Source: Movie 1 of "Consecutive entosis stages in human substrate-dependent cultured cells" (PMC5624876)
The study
The authors use light, confocal, electron and time-lapse microscopy, plus drugs against actin, microtubules and the Golgi apparatus, to study entosis, in which one living cell enters a neighbour. They use two adherent human tumour lines, MCF7 (breast adenocarcinoma) and A431 (epidermoid carcinoma).

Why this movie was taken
To follow individual cell-in-cell structures over time, as a check on stills of different cells. It is unlabelled transmitted light (differential interference contrast, 20x objective in the methods), with no fluorescent marker and no drug mentioned. The movie has no descriptive caption; the cells are probably MCF7, the line in the time-lapse methods, but A431 cannot be excluded. Those methods give one image per hour for up to 80 h on cell-in-cell structures chosen beforehand; the interval and total time of this 23-frame file are not stated. Single panel, no clock or scale bar visible. In the first and last frames, the solid arrow (OC) marks the outer cell and the dashed arrow (IC) the inner cell.

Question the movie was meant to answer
How do the shape, size and appearance of the inner and outer cells change over time, if at all, and what becomes of the inner cell?

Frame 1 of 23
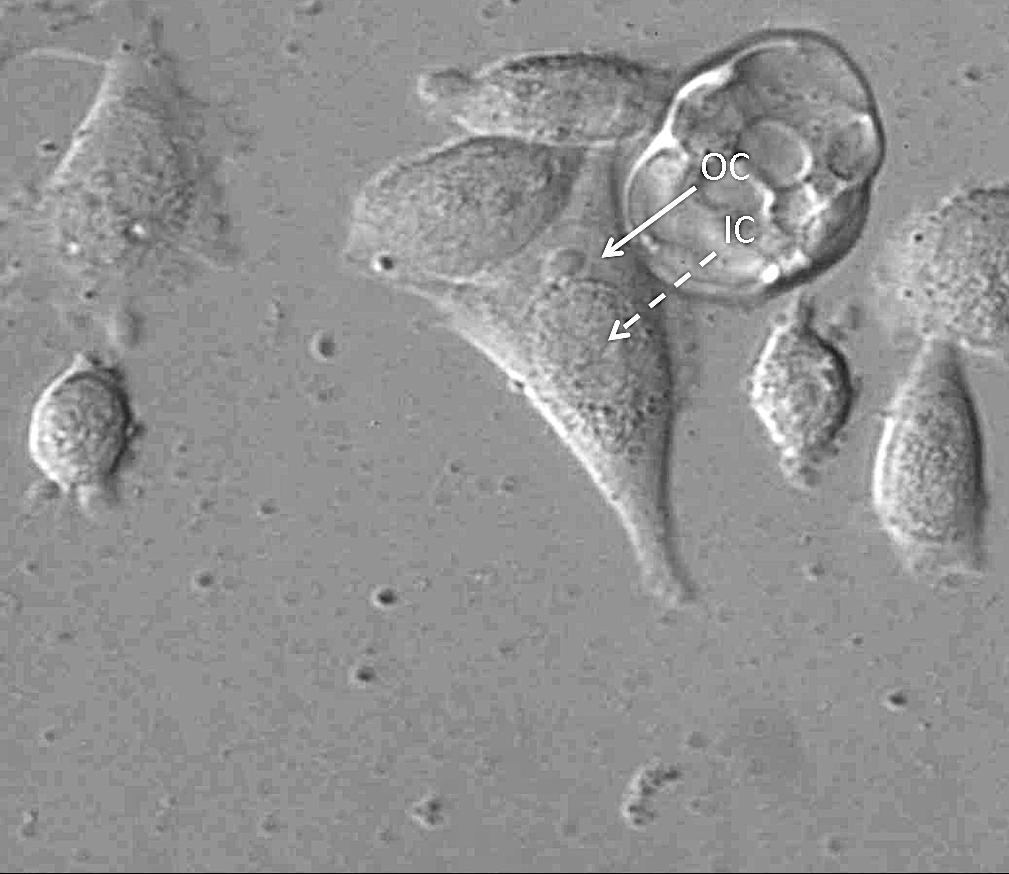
In entosis a living cell enters a living neighbour and comes to lie in a vacuole bounded by the host's membrane. In other work, mostly on cells kept in suspension, E-cadherin junctions hold the pair together and Rho/ROCK-driven actomyosin contraction in the inner cell powers entry. The captive may then die as the vacuole acidifies through lysosome fusion, or it may divide or escape. Here the cells grow attached, and the film asks what becomes of one captive without any drug.

The pair appears to be past entry. The outer cell is still anchored and spread, drawn into a long tapered tail and touching its neighbours, so carrying a captive has not made it round up. The marked inner cell lies in its broad, thick body as a rounded, granular mass. A small round body beside it, in smoother host material, is small for a whole nucleus; it could be a nucleolus in a host nucleus pushed aside by the captive, or a vesicle. No wide clear space surrounds the captive, which suggests a close-fitting vacuole and an early stage without obvious breakdown. The contrast comes from gradients in optical thickness, so neither the vacuole membrane nor its acidity can be read. The swollen, vacuole-filled round cell next to the pair is a separate structure, possibly a degenerating cell or another cell-in-cell.

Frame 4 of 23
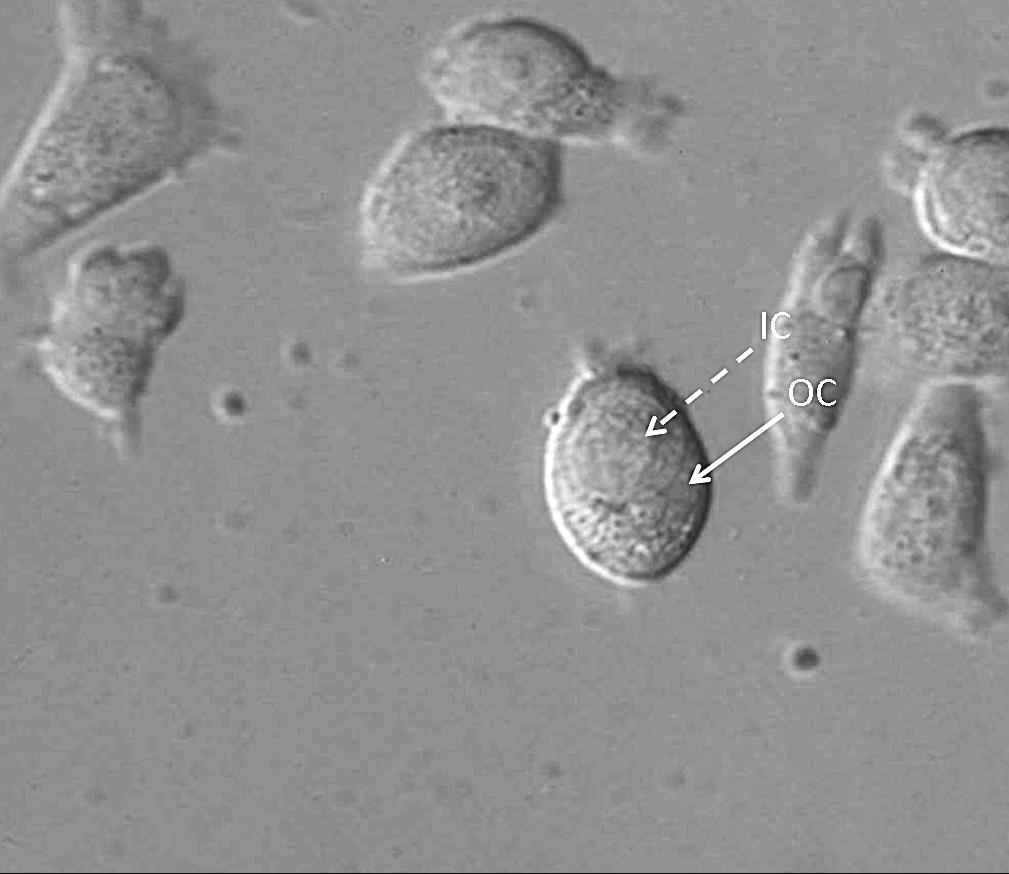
The host cell has let go of its neighbours and rounded up with the captive still inside. It first lost its broad contact with the adjacent cell and narrowed to a spindle held at both ends. It then released the upper contact and drew in toward its former tail, ending as a compact oval with a few small protrusions at the released end. Loss of adhesion with actomyosin contraction would produce this. Rounding before mitosis, ordinary motility or stress could each be the cause, and no chromosomes can be seen to decide.

Before the host narrowed, the captive showed a crisp rounded border and, inside its granular cytoplasm, a smoother zone holding a round nucleolus-like body, so it probably still had an intact nucleus. It stays rounded and finely granular, with no shrinkage or widening clear space, so digestion is not evident. It now fills one half of the host, whose coarser granular cytoplasm is packed into the other. The small round body of the host persisted on the captive's opposite side into the spindle stage but is no longer distinguishable.

The vacuolated neighbour disappeared early, probably by detaching, which fits a degenerating cell.

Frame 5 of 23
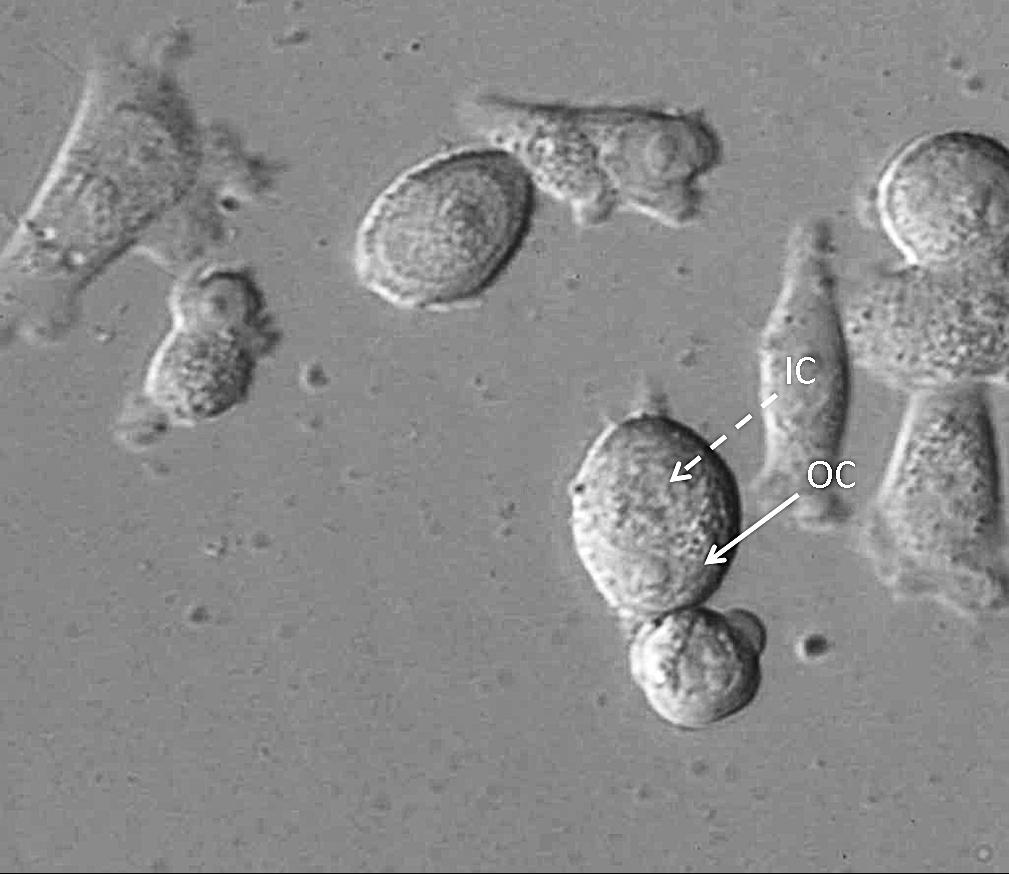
The host stays rounded with its captive still inside, and a smaller round cell now presses against its lower end. The newcomer could be a cell expelled by the pair or a very unequal daughter, but the host has not shrunk to match the loss of a cell that size. More likely it drifted or crawled in and stuck. Its side bleb and creased interior suggest a stressed cell. It is only about half as wide as the vacuolated cell that detached earlier, so it is unlikely to be that cell. Its arrival falls between frames.

The host's coarse granules, previously packed at the lower end, now lie along one flank, and a smoother area with a faint oval body occupies that end. A particle stuck to the host's surface has stayed on the same flank, so the captive and host contents have probably shifted inside a cell whose surface did not roll with them. The captive's edge is harder to trace, but no clear space or collapse signals digestion; a change in focus could also blur that edge.

The adjacent spindle cell has spread its foot, so rounding is not a culture-wide response.

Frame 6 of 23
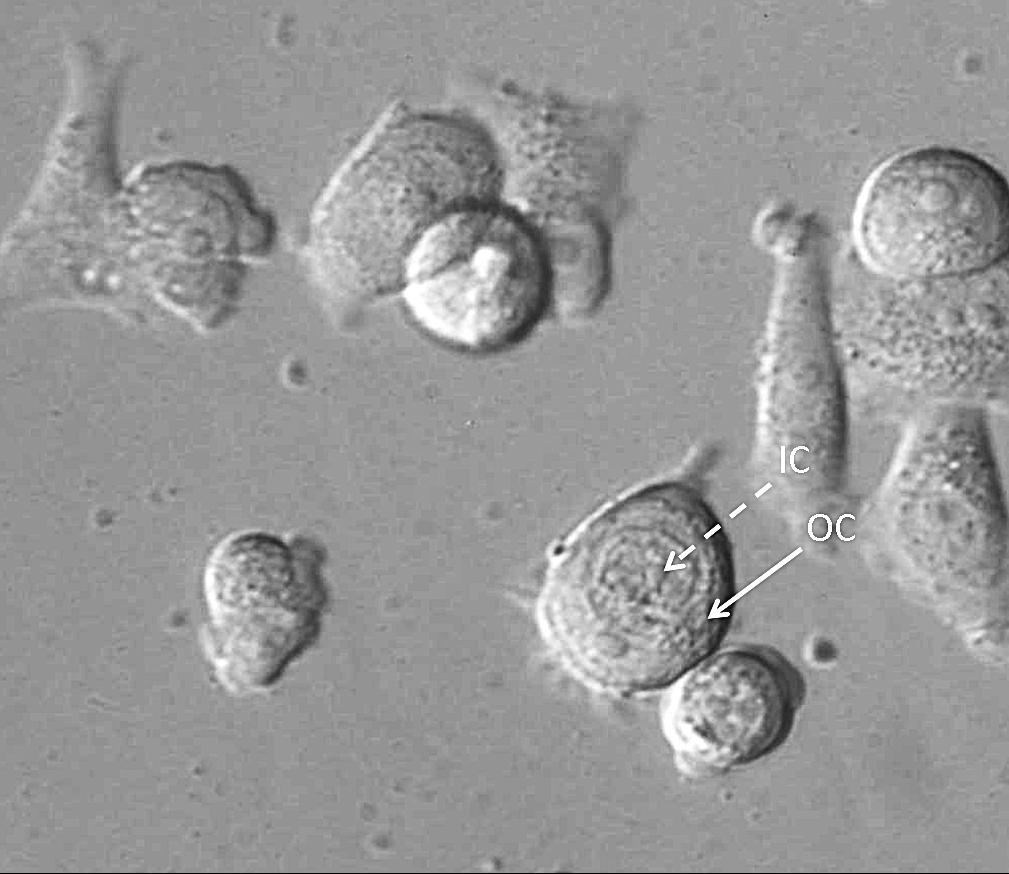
The host still holds its captive and is starting to take up more substrate, while the inner cell shows clearly again as a whole, rounded body. The host is slightly broader, with fine processes along its free flank and a longer protrusion at the top. These could be new adhesions or retraction fibres, but the broadening favours early respreading. It has not divided, which weakens premitotic rounding as the explanation without excluding it, since the interval is unknown.

The captive now lies near the host's centre, ringed by concentric contours that probably include its own edge and the vacuole wall, with host cytoplasm compressed around them. Its interior looks coarser, perhaps an early change in its contents, but a sharper focal plane could do the same. It has not collapsed. A small round body now shows clearly near the lower end of the host, a different side of the captive from where such a body lay when the host was spread. If it is the same one, the host's interior has turned around the captive; its size fits a nucleolus in a displaced nucleus better than a whole nucleus.

The attached small cell stays stuck to the host, and its blebs have changed position, so its cortex is still active.

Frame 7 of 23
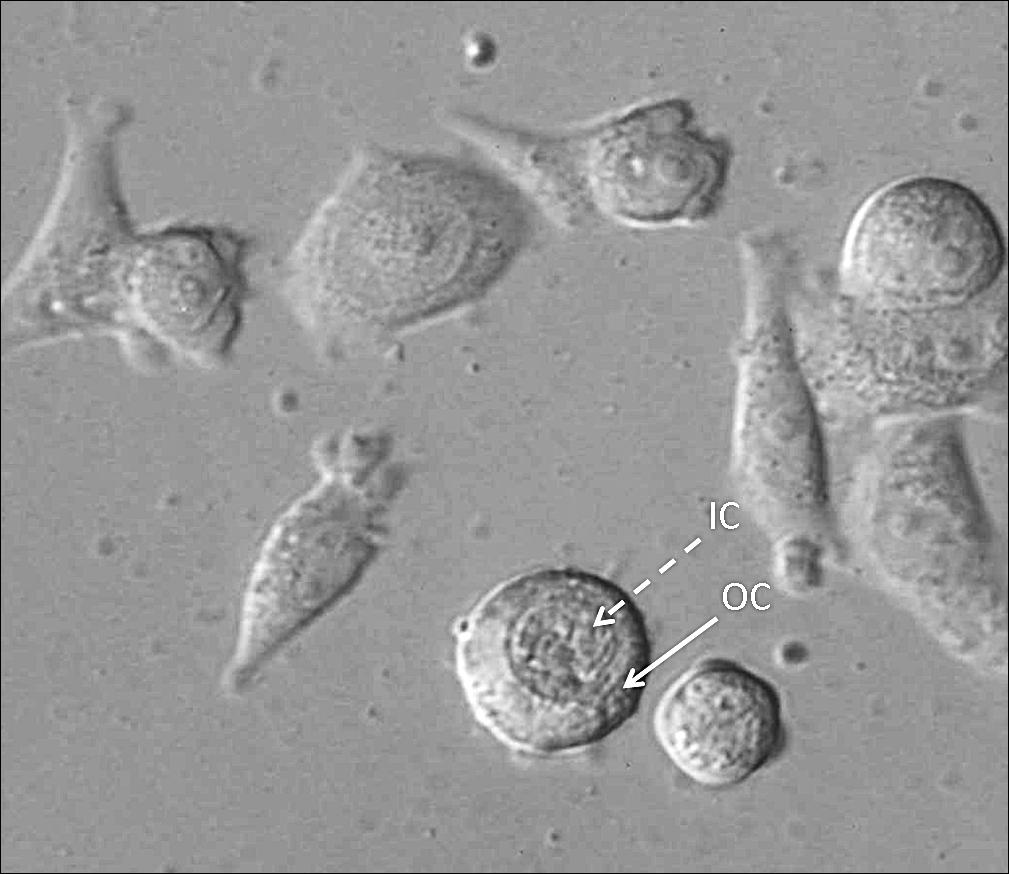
The host has rounded up again instead of spreading: it has drawn in its upper protrusion and become almost circular, with only short fine processes at its rim. My earlier reading of early respreading therefore described, at most, a brief attempt. Weak adhesion with cortical actomyosin tension would keep it in this shape; stress or a prolonged approach to mitosis remains possible, but no division is visible.

The captive is still whole and close to its former size, with a distinct rounded boundary. Its coarse, clumped interior has persisted, which makes a real change in its contents more likely than focus alone. Early degradation is one guess, but the captive has not shrunk and no clear space surrounds it. Smooth host cytoplasm, or possibly a displaced nucleus, lies along one side of it.

The small cell has separated from the host and lost most of its blebs, so their contact was loose and did not lead to a second entry. Nearby, a previously compact cell has elongated, showing that the culture still supports spreading.

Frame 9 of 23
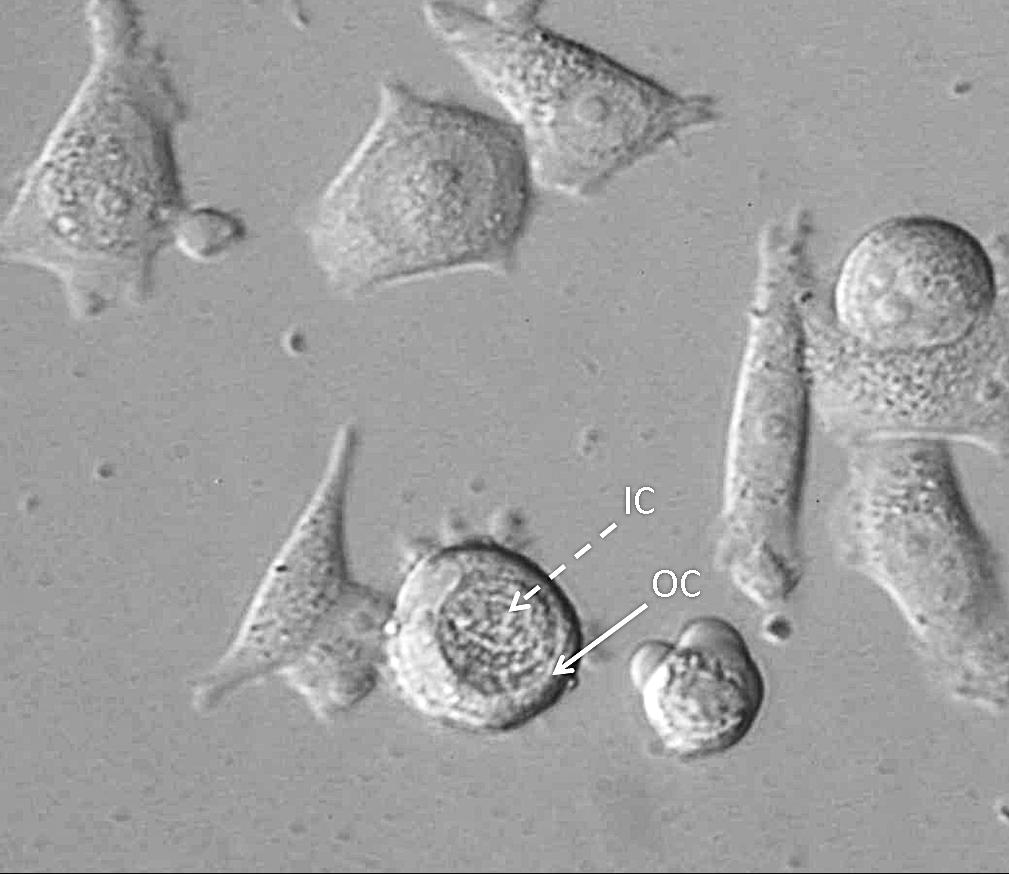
The host stays rounded and keeps its captive through this interval, so rounding is now a lasting state. No division has followed, which makes a brief premitotic phase less likely. Tension in its cortex with few adhesions would hold this shape; only small, blurred protrusions form along its upper rim.

The captive remains whole and has not shrunk. Its clumps have given way to coarse granules spread evenly through it, so its contents are reorganising, although focus may contribute. Lysosomal attack could begin this way, but a living cell could also look like this. A smooth, pale body now lies between captive and host edge, possibly the host's nucleus pushed aside.

The separated small cell has resumed blebbing, with large, smooth, granule-free bulges, as when membrane lifts off a contracting cortex; it is probably stressed or dying. A shrunken, heavily blebbed cell appeared briefly beside the pair and then left, probably a floating dying cell. The nearby elongated cell has extended a lobe that reaches the host's flank, without sign of entry.

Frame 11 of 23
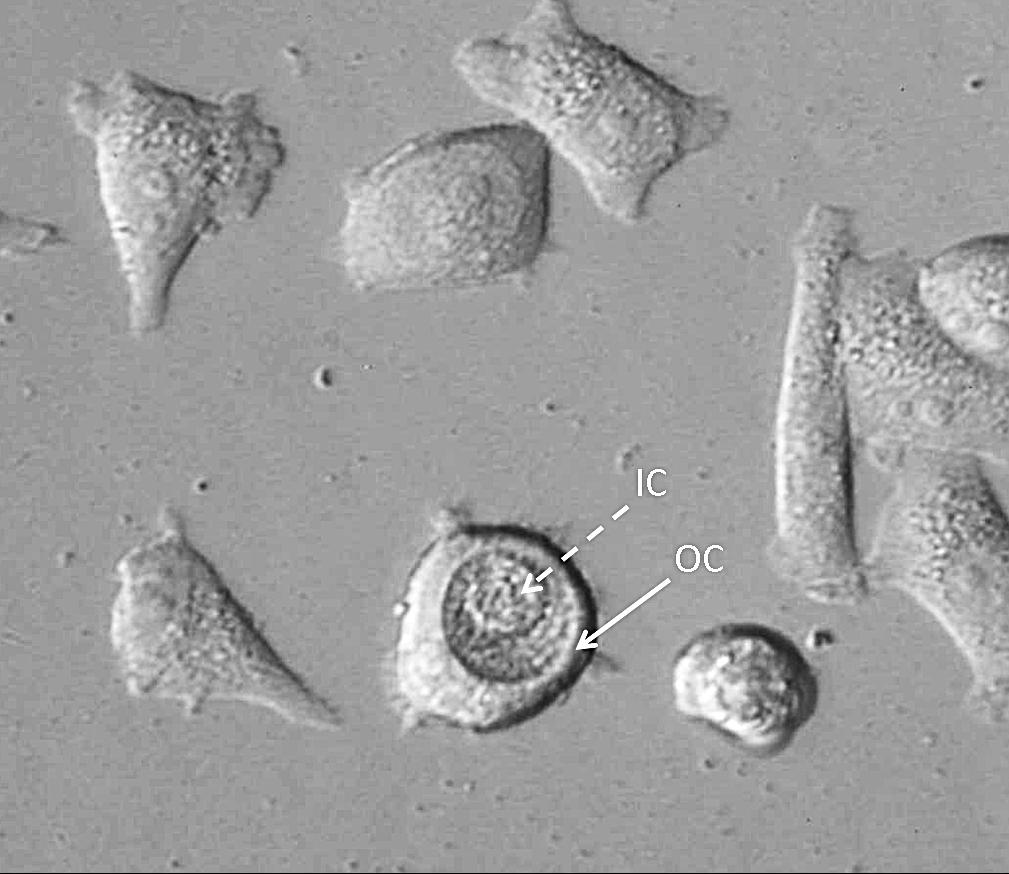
The captive has become a distinct, nearly circular body inside a host that is still mostly rounded. Its outline is smooth and sharp, which suggests an even tension at its surface or a tightly fitted vacuole, though focus may help. It has not shrunk; if anything it is slightly wider than when the host first became round, and no clear gap has opened around it, so bulk digestion is still not evident. Its granules are now arranged in concentric zones, with a ring around the centre. That ring could outline the captive's nucleus or mark cytoplasm reorganising as it degrades; without a viability or lysosome marker, neither can be chosen.

The host has flattened along one flank and put out short processes at its corners, perhaps new attachments, but this is too slight to call respreading. The pale body I guessed was its nucleus can no longer be made out separately.

The neighbour that touched the host withdrew its lobe, compacted, then moved off and re-elongated, so that contact was transient. The small cell resorbed its large blebs, leaving a broad bulge; its cortex can still retract, which does not tell a stressed cell from a dying one.

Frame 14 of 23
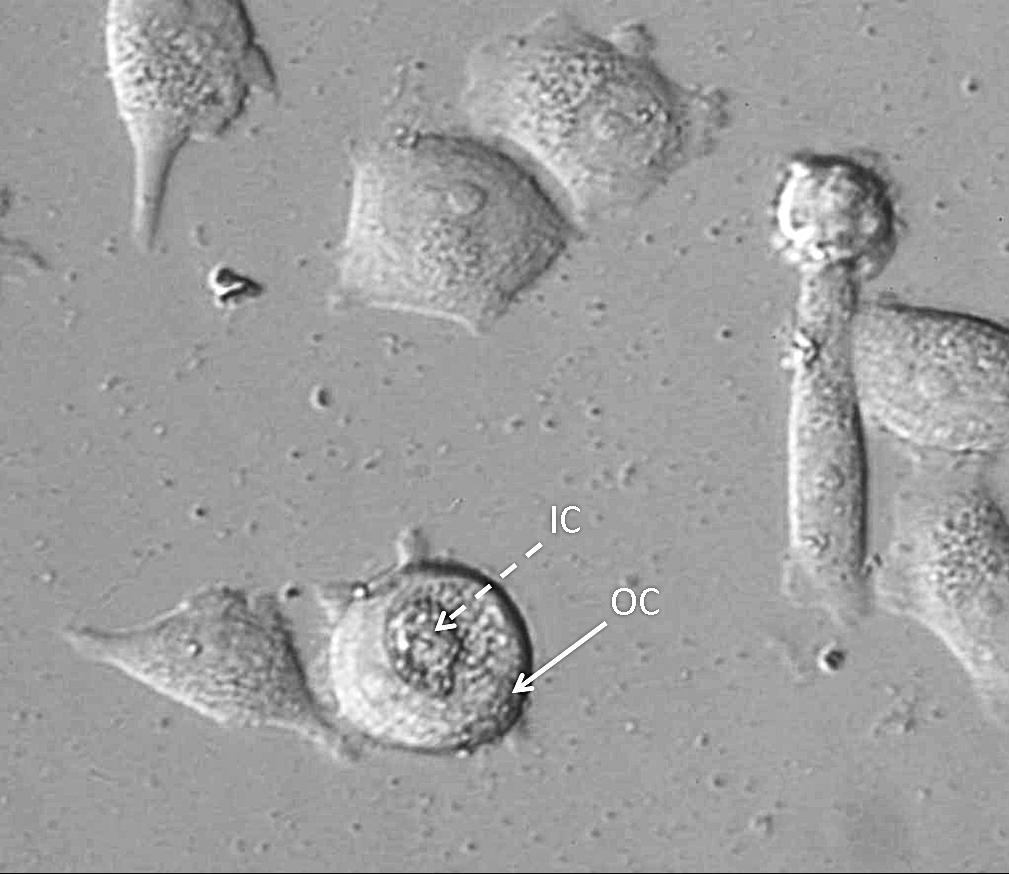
The captive swelled slightly and is now probably starting to break down. Its sharp circle first widened to about three-quarters of the host's width, the largest so far, while coarse granules gathered into an off-centre core. The boundary then faded on the side away from the spread neighbour. What remains distinct is a smaller, irregular, coarsely granular core, with looser granules between it and that flank. Swelling of a dying cell or its vacuole, then loss of the cell's border and condensation, would produce this order, and the sharp circle may partly have been the vacuole wall. A tilt or focal shift could hide the edge, but the progressive change makes focus alone less likely. Acidification and death remain unproven without markers.

The host stays round and about the same size, so it has neither released the captive nor visibly divided. It briefly extended one process, then withdrew it. The neighbouring spread cell has moved back against its flank.

The small blebbing cell met another ragged round cell, then both left the field, consistent with loosely attached or floating cells.

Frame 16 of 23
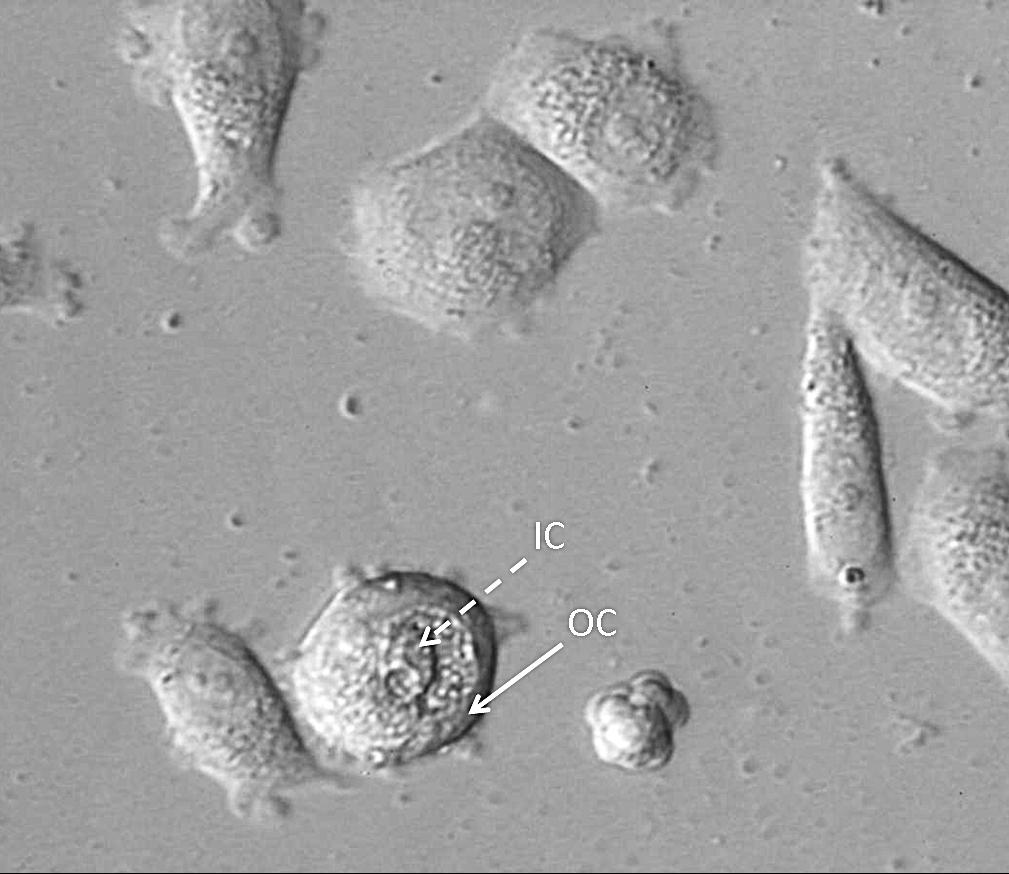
The captive's breakdown probably continues, within a profile that has become smaller. A curved boundary reappeared first, enclosing the coarse core and its loose granules, and it spans only about three-quarters of the diameter of the sharp circle seen at its widest. The boundary's earlier fading was therefore partly focus or tilt, but the loss of size is supported. Inside it the core then gave way to an uneven mass with a dark, curved crease, which follows the core's former edge, a small ring-shaped body and scattered granules. The ring could be a condensed nucleus, a vesicle or a digestion remnant.

The host remains round and undivided. A small, smooth oval body appeared on the captive's other side, toward the neighbour, then was lost among granular cytoplasm; it is the size of a nucleolus in a nearby spread cell, so it may mark the host's displaced nucleus, or be a vesicle. The host now bulges toward its neighbour, which had pulled away and come back, so their adhesion is labile.

A lobed, apoptotic-looking cell has arrived nearby; the host has not shrunk as expulsion of a cell would require, so it probably drifted in.

